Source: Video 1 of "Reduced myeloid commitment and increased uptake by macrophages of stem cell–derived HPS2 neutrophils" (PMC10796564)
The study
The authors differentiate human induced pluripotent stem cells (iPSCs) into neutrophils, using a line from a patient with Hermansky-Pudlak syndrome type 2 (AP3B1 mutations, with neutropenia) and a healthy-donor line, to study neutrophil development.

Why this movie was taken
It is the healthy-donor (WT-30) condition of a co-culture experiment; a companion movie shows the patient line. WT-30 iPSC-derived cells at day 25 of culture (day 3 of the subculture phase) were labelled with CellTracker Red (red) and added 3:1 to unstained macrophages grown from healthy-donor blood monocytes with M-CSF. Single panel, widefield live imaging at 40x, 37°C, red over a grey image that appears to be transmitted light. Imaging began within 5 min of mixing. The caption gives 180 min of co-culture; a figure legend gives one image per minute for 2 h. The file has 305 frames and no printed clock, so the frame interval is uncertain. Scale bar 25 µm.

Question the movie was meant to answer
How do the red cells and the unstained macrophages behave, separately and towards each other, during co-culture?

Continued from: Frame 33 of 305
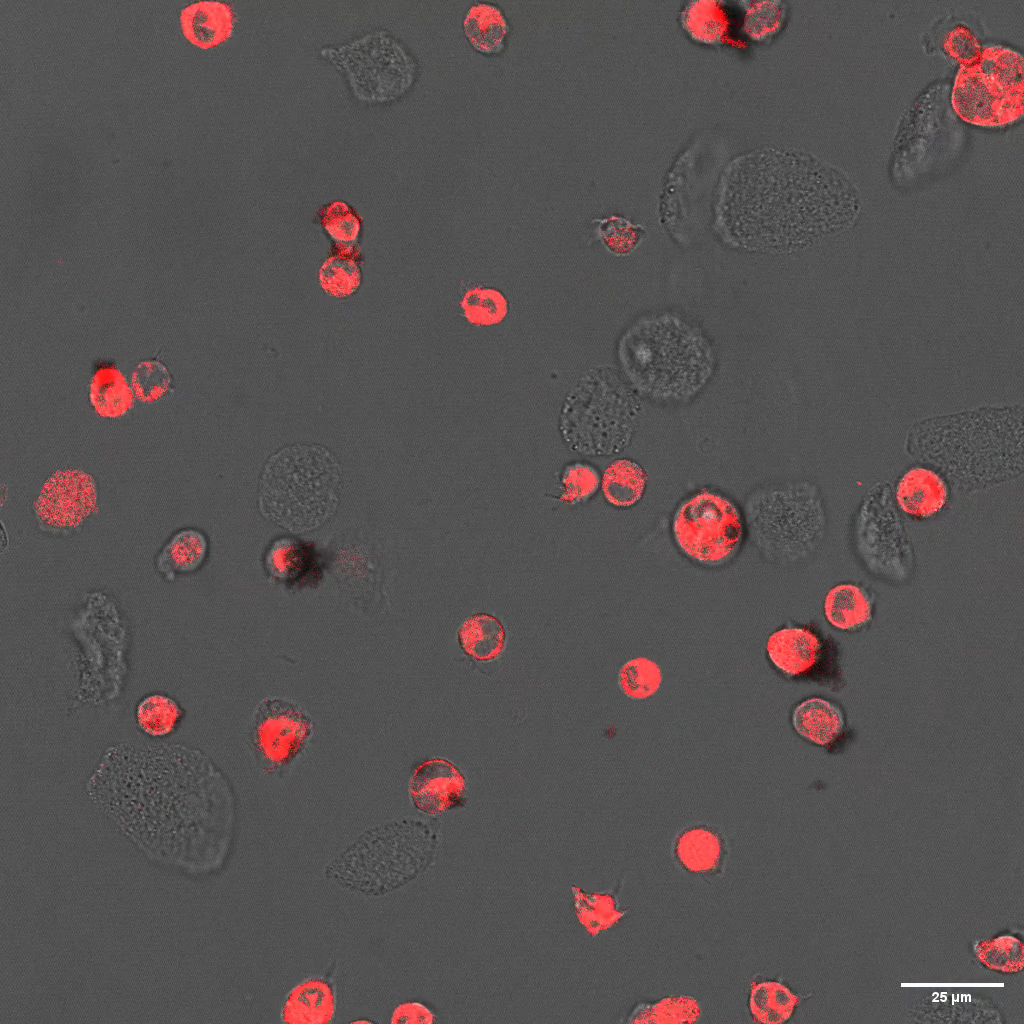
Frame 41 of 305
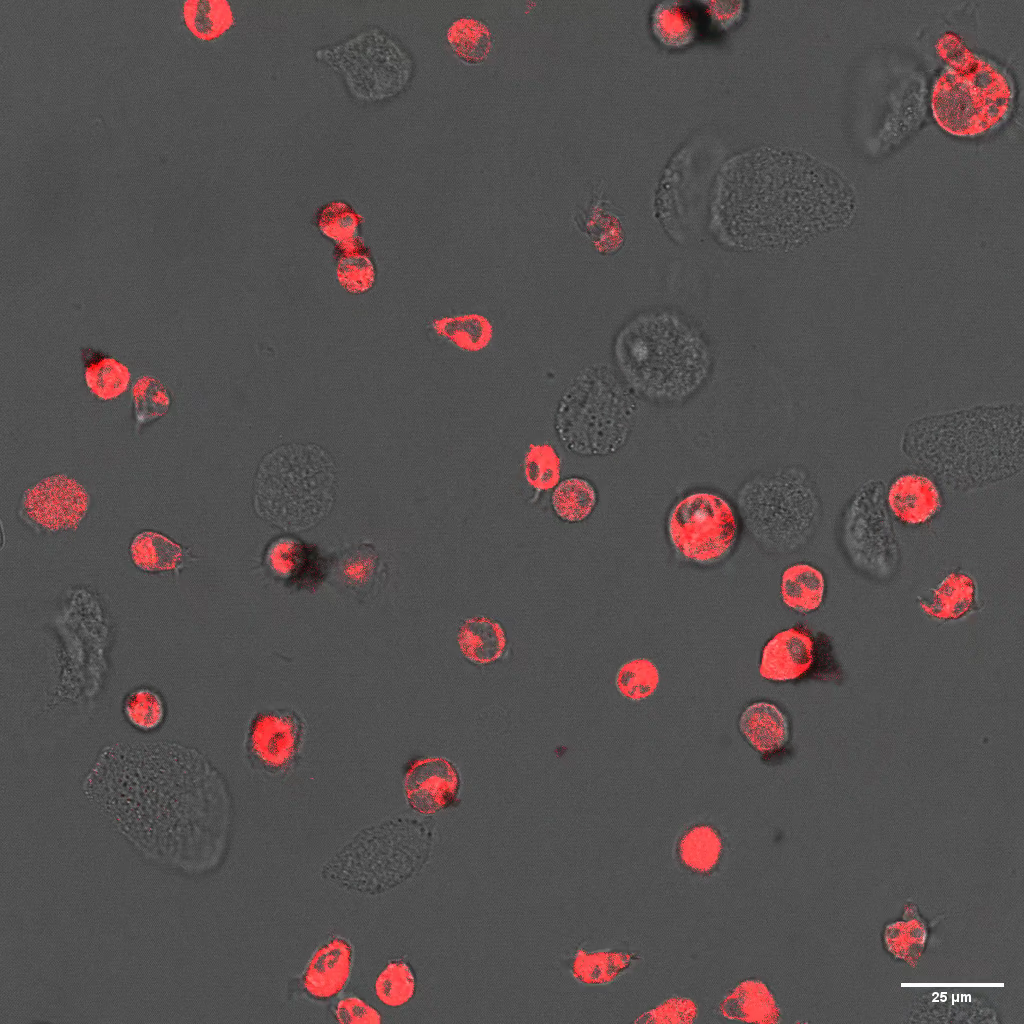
The labelled cells keep crawling, turning and rounding up, while most macrophages hold their position. Near the bottom, one cell stretches sideways, swings its long axis round and stretches again, ending about 14 µm away; its dominant actin front is probably being replaced repeatedly. Another near the right edge travels about 23 µm, dimming and then regaining dye on the way. Beside the left-hand macrophage, the almost dye-free outline also regains a compact labelled body with a fine fringe. This argues against my membrane-rupture guess and favours changes in spreading or focal height.

In the centre, a cell with a lobed nucleus stretches into a teardrop, its nucleus deforming with it. The labelled pair below the touching macrophages moves off together, perhaps with the ragged cell towing the rounder one.

Near the upper right, an elongated macrophage-like cell spreads a thin, smooth lamella away from the large labelled cell, showing it can remodel without engulfing its neighbour. No uptake is visible.

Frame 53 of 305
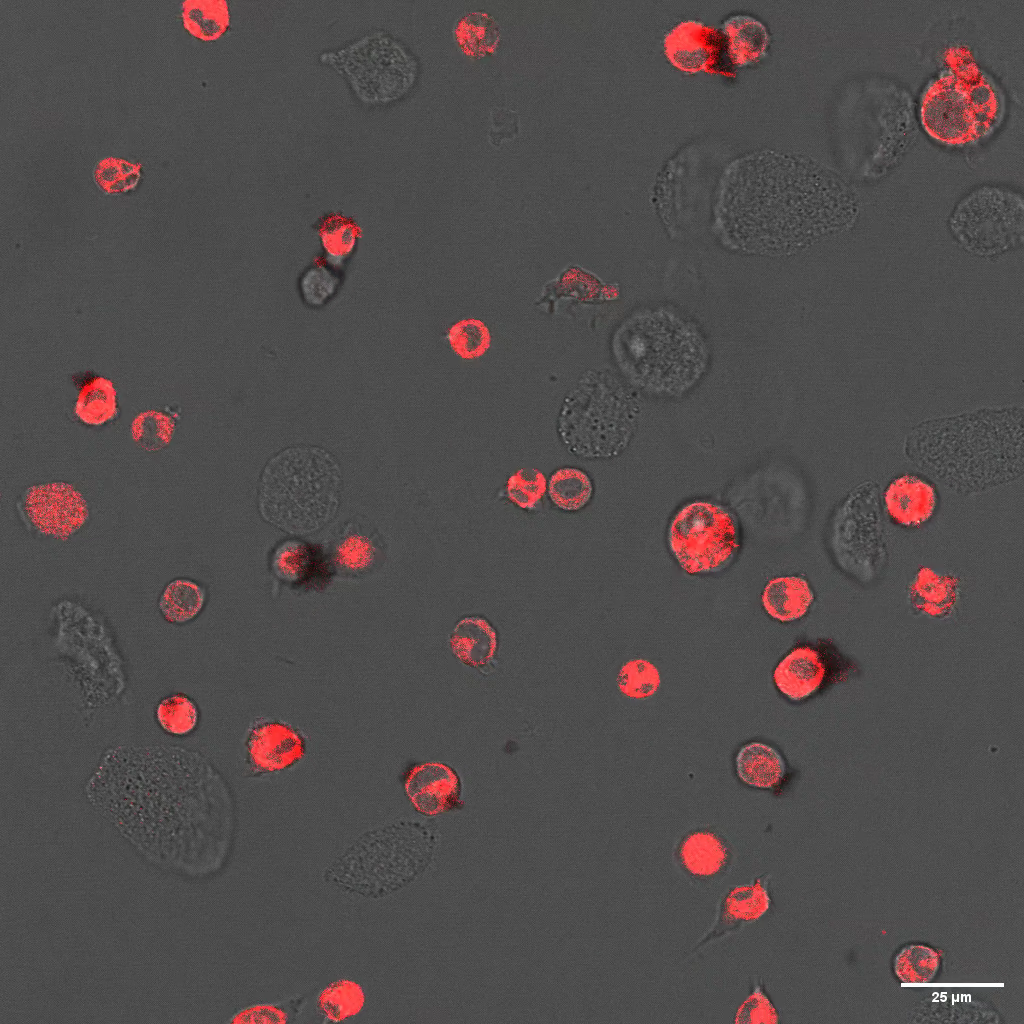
The labelled cells continue to migrate in bursts between rounded pauses. Near the lower edge, one cell leaves a labelled neighbour and covers about 29 µm in the last six intervals, roughly 5–8 µm/min, trailing a long, thin tail. Its front is probably advancing faster than its rear adhesions can release. By contrast, the central teardrop cell withdraws its tip and rounds up, its nucleus rounding with it.

Encounters with macrophages remain transient. On the right, a ragged cell loops about 14 µm away, returns close to the crescent-shaped macrophage, then moves off and ruffles again. The faintly labelled cell flattens and heads back toward the upper paired macrophage.

Beside the large vacuolated labelled cell, an unstained macrophage abruptly blurs while neighbours stay sharp, suggesting that it partly lifts or thickens. In the upper-left pair, the lower labelled cell turns pale just as suddenly; a height change is likelier than dye loss, but lysis is not excluded. No uptake is visible.

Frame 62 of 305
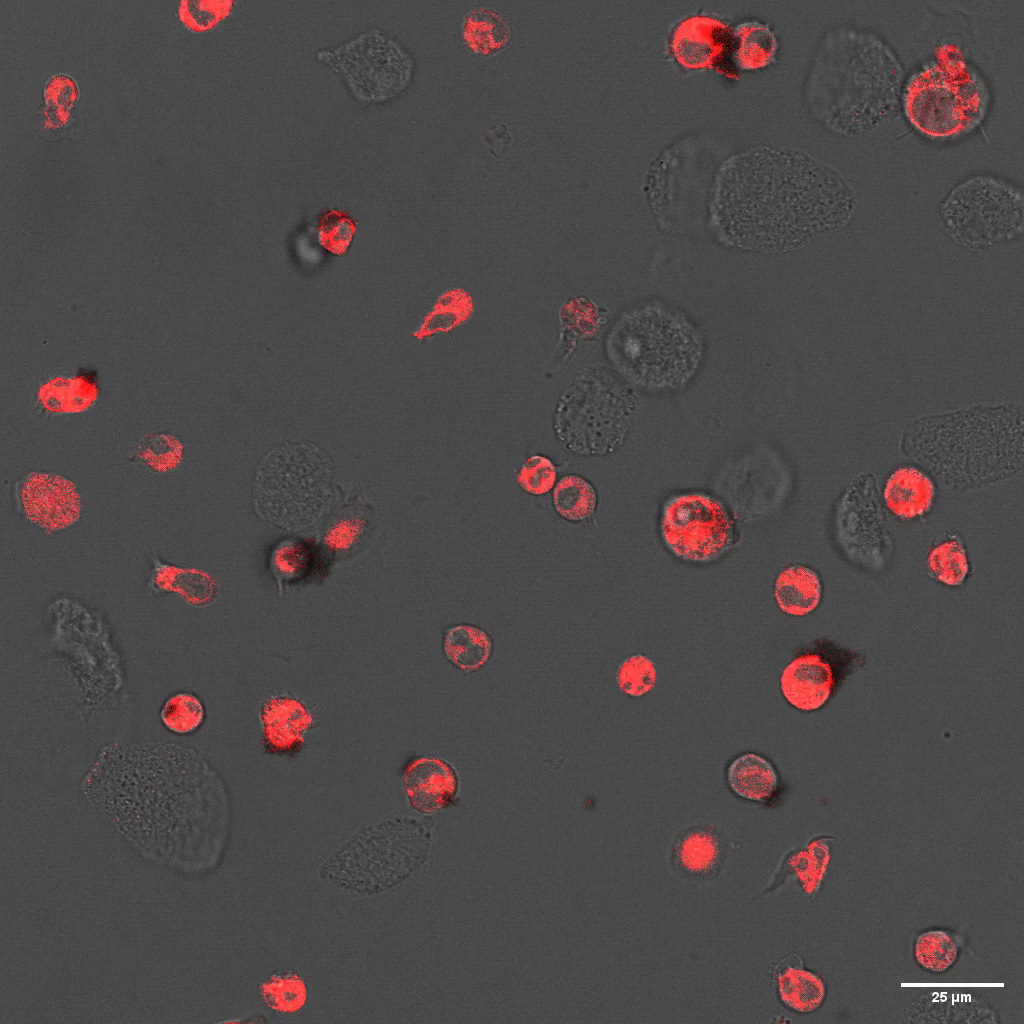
The labelled cells are still migrating in short surges, because polarity keeps forming and collapsing within each cell. The tailed cell near the lower edge stalls, then moves about 12 µm in two intervals with its tail still drawn out, so rear release probably remains limiting. At the far upper left, a cell jumps about 11 µm in one interval, then stalls. The central cell rebuilds its teardrop, with two dye-free nuclear lobes lined up along it, so its earlier rounding was a pause.

One of the pair below the touching macrophages pales for a single frame and recovers. With the upper-left pale cell now blurred as a whole, this favours height change over lysis.

The faintly labelled cell touches the upper paired macrophage, backs off and rounds up beside it, trailing fine processes. Near the upper right, the granular body of the macrophage-like cell shifts into a new, rounder footprint while still beside the large labelled cell. Fine labelled specks move with its granules; some were already there at frame 1, so they could be fragments taken up earlier, or autofluorescence. No uptake of a whole cell is visible.

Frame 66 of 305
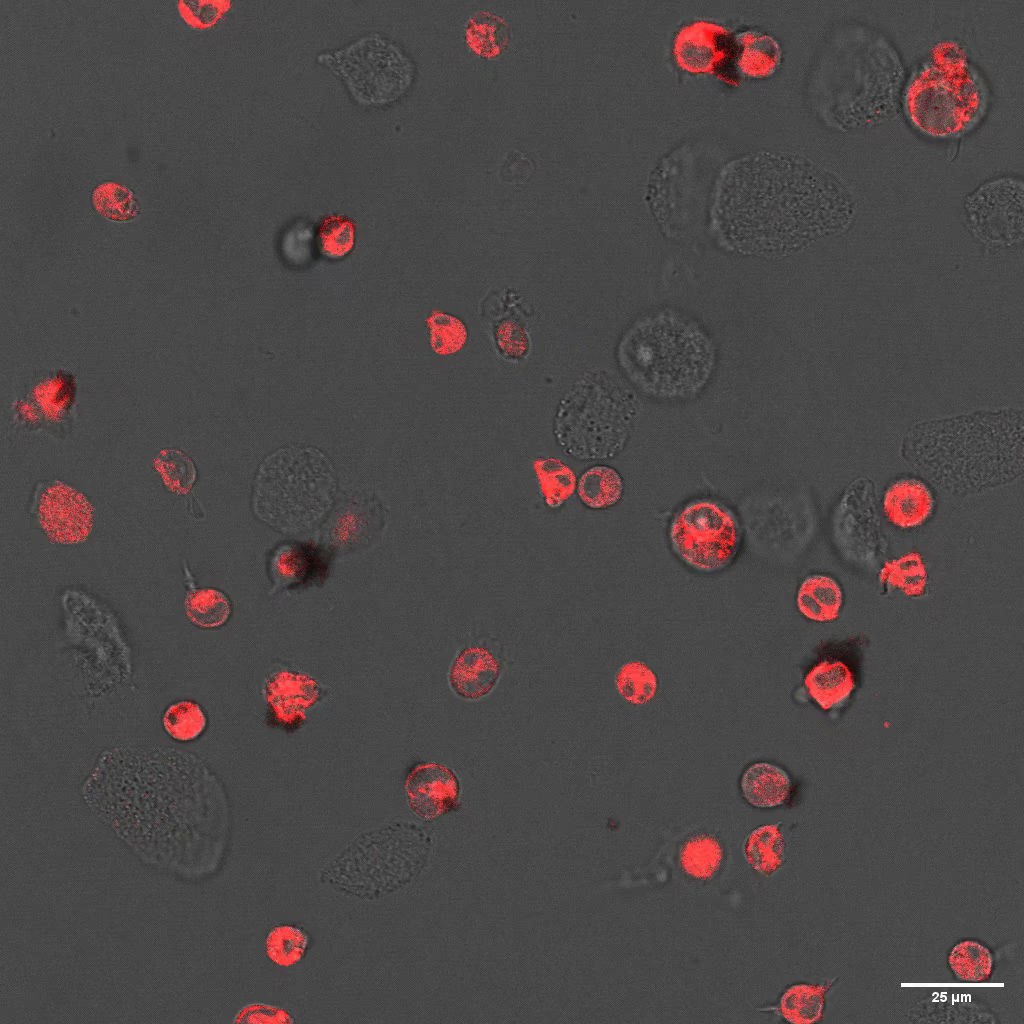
Polarity keeps forming and collapsing in the labelled cells, and rear release no longer looks limiting in the tailed cell. It pulls in its tail within two intervals, then moves about 10 µm toward that former rear side, suggesting front–rear reversal. At the far upper left, another cell travels about 28 µm, mostly in the middle two intervals, before rounding up, and the central teardrop rounds up again.

Contact with macrophages still has no fixed outcome. The faintly labelled cell leaves the upper paired macrophage by about 18 µm, while a ragged cell returns to the crescent-shaped one and spreads a ruffled edge against it. The blurred macrophage beside the large vacuolated labelled cell shifts roughly 9 µm in one interval, supporting partial detachment.

Farther below, a labelled cell abruptly becomes angular as pale, rounded blebs appear around it. Early death is possible, but retained dye argues against complete lysis. No uptake is visible.

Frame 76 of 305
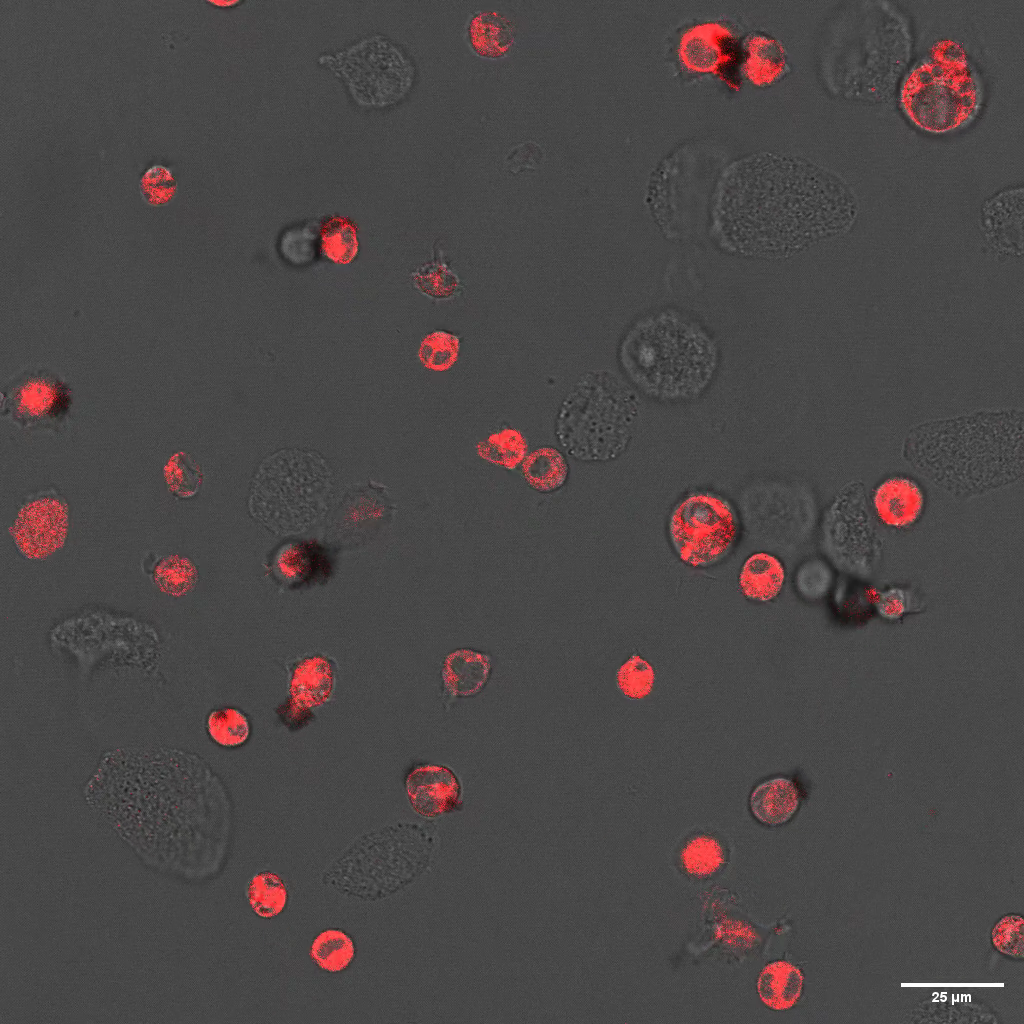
One labelled cell blebs vigorously and then leaves the focal plane, so its fate is open. It turns lumpy and pushes out rounded bulges, some filled with dye (frames 67–70). Between frames 70 and 71 nearly all its dye vanishes as several pale, rounded bodies surround a dark, defocused mass, yet one bulge is still labelled at frame 72. This favours blebbing plus a rise out of focus over emptying through a failed membrane, although early death remains possible. The group shifts about 20 µm to the tip of the crescent-shaped macrophage, but no engulfment is visible. The ragged labelled cell meets it, then shrinks and pales, keeping only patchy dye; damage or a height change could explain this.

Other labelled cells stay motile. Near the bottom, a dye-bearing strand roughly 17 µm long settles into focus beside a round labelled cell at frames 66–68, perhaps debris shed elsewhere. The cell that had lost its tail crawls to the strand, and by frame 76 it sits spread and ragged over the site, with the strand no longer distinct, so it may be gathering it up. The pair below the touching macrophages again travels together, the ragged cell leading, which supports towing.

At far left, the elongated macrophage-like cell turns its long axis and fans out above a narrow tail, probably repolarising its actin front.

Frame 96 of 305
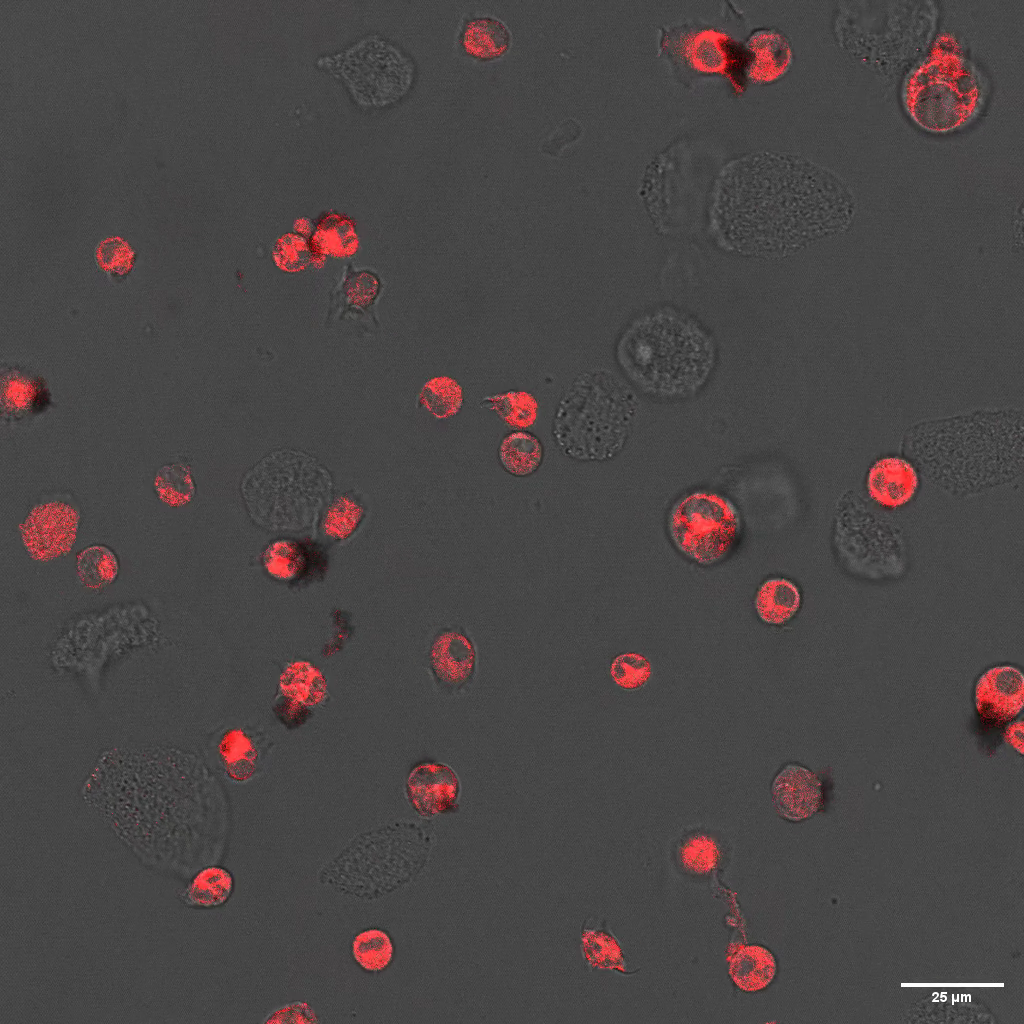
The cell that blebbed and seemed to empty still holds its dye, so I withdraw my concern about death. The round body among the dark debris is sharply labelled with a clear nucleus at frame 84, pales, and is sharp again at frames 90 and 96. Such flips fit a cell bobbing above the surface; its earlier bulges, some of them dye-filled, were probably reversible blebs. Its ragged neighbour recovers dye by frame 77 and stays beside it as the cluster travels about 40 µm away from the crescent-shaped macrophage, perhaps towing it.

The long-pale cell in the upper-left pair regains dye from about frame 79, with brief dimming, arguing against lysis. Beside the left-hand macrophage, the dye-poor, flattened cell gathers into a compact, labelled body, supporting reversible thin spreading.

Near the bottom, the ragged cell rearranges the labelled strand before leaving: by about frames 80–87 the strand stretches between two round labelled cells instead of hanging beside one. The ragged cell then ends about 30 µm away, so it moved this material but did not clear it.

Two labelled cells now touch macrophage borders, at the crescent-shaped cell and the large lower-left one. The macrophages mostly hold position, with no visible uptake.

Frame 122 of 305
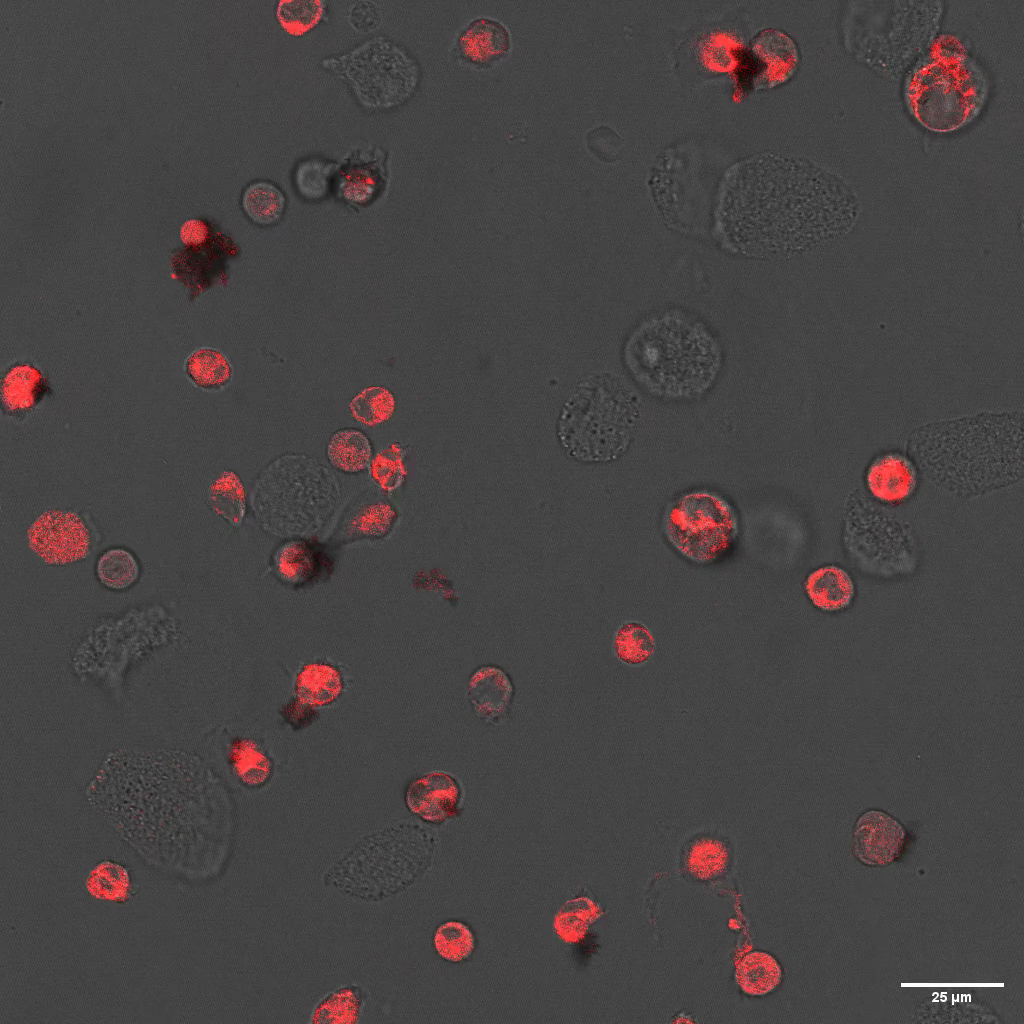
The labelled cells are still crawling actively, but some of the movement is now clearly passive. A patch of dark debris and several round cells without a front shift the same general way, toward the right, while spread macrophages barely move; this common drift means that joint travel alone does not prove towing. The labelled trio below the touching macrophages instead goes roughly 30–40 µm the other way, with shifting ragged edges and a fast phase around frames 109–113, so it is probably crawling.

The trio joins other labelled cells around the left-hand macrophage. A local attractant is possible, but so is chance. The lower-left contact ends, with its labelled cell about 25 µm away, while another stays wedged between the two right-hand macrophages. Neither outcome involves visible uptake.

In the upper-left cluster, the faintly labelled, ragged cell crawls in and joins the others by about frames 103–106. The cells then bunch, fade and move off together, leaving a blurred pale body beside a ragged cell. Stacking out of focus is likeliest, given earlier recoveries, but damage or uptake by the ragged cell is not excluded.

